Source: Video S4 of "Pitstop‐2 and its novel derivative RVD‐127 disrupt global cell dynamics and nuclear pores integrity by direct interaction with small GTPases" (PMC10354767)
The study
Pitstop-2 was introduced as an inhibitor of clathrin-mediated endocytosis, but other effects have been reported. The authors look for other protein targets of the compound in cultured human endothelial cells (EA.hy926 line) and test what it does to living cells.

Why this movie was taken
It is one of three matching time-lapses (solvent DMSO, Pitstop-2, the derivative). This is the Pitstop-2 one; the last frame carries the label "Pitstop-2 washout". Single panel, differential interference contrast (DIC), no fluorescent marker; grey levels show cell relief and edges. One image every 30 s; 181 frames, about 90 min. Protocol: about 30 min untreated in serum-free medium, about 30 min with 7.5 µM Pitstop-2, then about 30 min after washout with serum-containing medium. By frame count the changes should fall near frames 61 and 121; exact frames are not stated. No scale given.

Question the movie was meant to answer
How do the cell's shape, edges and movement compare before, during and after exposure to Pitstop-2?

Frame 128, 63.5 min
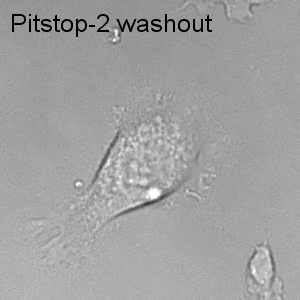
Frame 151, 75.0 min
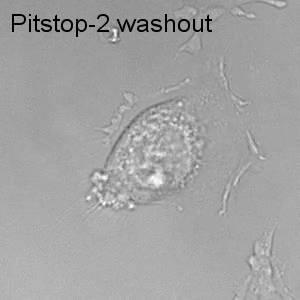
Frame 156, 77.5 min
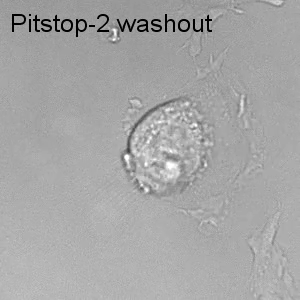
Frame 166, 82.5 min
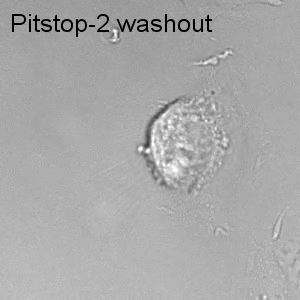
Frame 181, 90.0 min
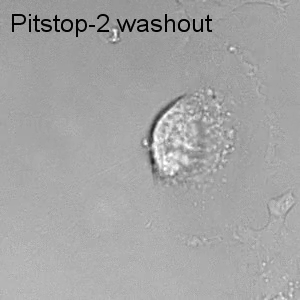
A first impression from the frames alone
After drug removal the cell repolarises in the opposite direction, so its pre-drug rear becomes its front. Seen: before treatment the cell led with its broad lower lamella and upper fan, and its steep rear released on the opposite flank (25–28 min). After washout that same flank puts out the dominant lamella. The old lower front collapses by 77.5 min and the body moves into the new sheet. Inference: losing all protrusion for 30 min may erase or invert front-rear memory, for example if a front-associated inhibitor persists or the old rear had more free spreading area. Serum or the neighbours on that side could also have steered it. The notes say the DMSO cell kept its direction, but that is one cell against one.

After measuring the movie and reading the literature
Paused cell restarts in the opposite direction
One endothelial cell (1 of 1 filmed with Pitstop-2) stopped in the drug, put out lamellae at both ends after washout, then pulled in its old front and moved almost straight back; whether the drug caused the turn is untested.

The claim that the drug erases or inverts a cell's memory of front and rear cannot be tested here: it needs many cells, a drug-free turning rate, washout without serum and polarity markers. What remains is a real reversal in one cell, 1 of 1 filmed with Pitstop-2.

Its body moved about 41 px to the lower left before drug (about 37 px after correcting an early shift of the field), 10 px in drug, and 49 px to the upper right after washout, 170 to 175 degrees from its first course.

The old front was not simply replaced. Ruffles returned there at frames 123-124 and a lamella appeared on the former rear at 125-126. The old front remained the more active end until frame 150. It then beaded up and pulled in, while the body moved into a broad sheet over the top, right and lower right. Part of that sheet grew where a fan existed before treatment. An inhibitor persisting at the old front fits this poorly, as that edge woke first or together with the rear. Kymographs and frames suggest that the old front shrank in drug, but an automatic edge detector gave the opposite, so weakened adhesion remains a guess.

The other cells do not tie reversal to the drug. Of two cells given the fluorescent derivative, one reversed by under 6 px and one turned 65 degrees; the single DMSO movie cell kept its course although it also received serum. The weakly reversing cell had already built a lamella at its released rear before any drug. The Pitstop-2 cell's tail snapped four frames before drug, so treatment may have postponed the same rebound. In the paper's Figure 3b, read by eye, the one DMSO outline appears to reverse without drug and the one Pitstop-2 outline does not reverse after washout.

The source reports that arrest is reversible and measures non-overlapping area, which discards direction. Stopping, rounding and repolarising the opposite way is known in cells at microlane ends, and weakly polarised neutrophil-like cells are easier to turn. What is new is only this single example after Pitstop-2.

I favour ordinary re-spreading with competition between edges (about 50%), then tail-release rebound or serum and neighbours (about 20% each). The authors' 20 cells per treatment could decide it: measure the angle between travel before drug and after washout, compare with DMSO over the same gap, and note when each tail lets go.

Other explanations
(1) Drug-independent rebound at a freshly released rear, about 20%. For: tail snapped at frame 57, 4 frames before drug; in 1 of 1 comparable drug-free event (RVD-127 lower cell, before drug) the tail released by frame 30-33 and a lamella formed there by 46-48. Against: that cell's body did not clearly turn back until after washout, and then by under 6 px; in the main cell many edges restarted, not only the rear.
(2) Serum or neighbours, about 20%. For: washout adds serum; a neighbour lies lower right. Against: 1 of 1 DMSO cell got serum and kept course; net motion is upper right, not towards that neighbour.
(3) Inhibitor persisting at the old front (inverted memory), about 4%. For: precedent in PMC10553818. Against: the old front restarts first or together and stays active about 10 min; the published Rac recovery half-time is 90 s.
(4) Drug-induced loss of polarity memory beyond ordinary turning, about 5%. Against: 0 of 2 other treated movie cells reversed strongly; Fig 3b Pitstop-2 outline did not reverse.
(5) Drift or splice artefact, below 1%.

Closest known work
Nearest by sequence: PMC7153896 (opened, passages): MDA-MB-231 cells stop at microlane ends, lose the lamellipodium, round up and repolarise the opposite way, about 100 min; geometry instead of drug. Nearest by mechanism: PMC10553818 (opened, passages): HL-60 cells show a net bias to reverse after local then global PI3K stimulus, attributed to a local Rac inhibitor; here the old front restarts. PMC8595366 (opened, passages): weakly polarised, slower HL-60 cells reverse more readily under optogenetic stimulus. Source PMC10354767 (opened, passages): same drug and cells, reversible arrest, no direction. PMC4509518, PMC4552721: openings only, contact inhibition of locomotion. Left as new: only the description of one EA.hy926 cell reversing after Pitstop-2 washout. None of 10 title/abstract searches returned a report of direction after washout of Pitstop-2 or a Rac inhibitor.

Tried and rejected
Texture-threshold centroid: area jumped from about 4,000 to 13,000 px, replaced by template tracking. Automatic edge detector: noisy and in conflict with the kymograph during drug, so no argument rests on it. Sector activity mixes body texture and motion with lamella. Figure files not readable in Python, so Fig 3b was judged by eye. Not possible here: population angles, serum-free washout, Rac1/RhoA or centrosome markers.

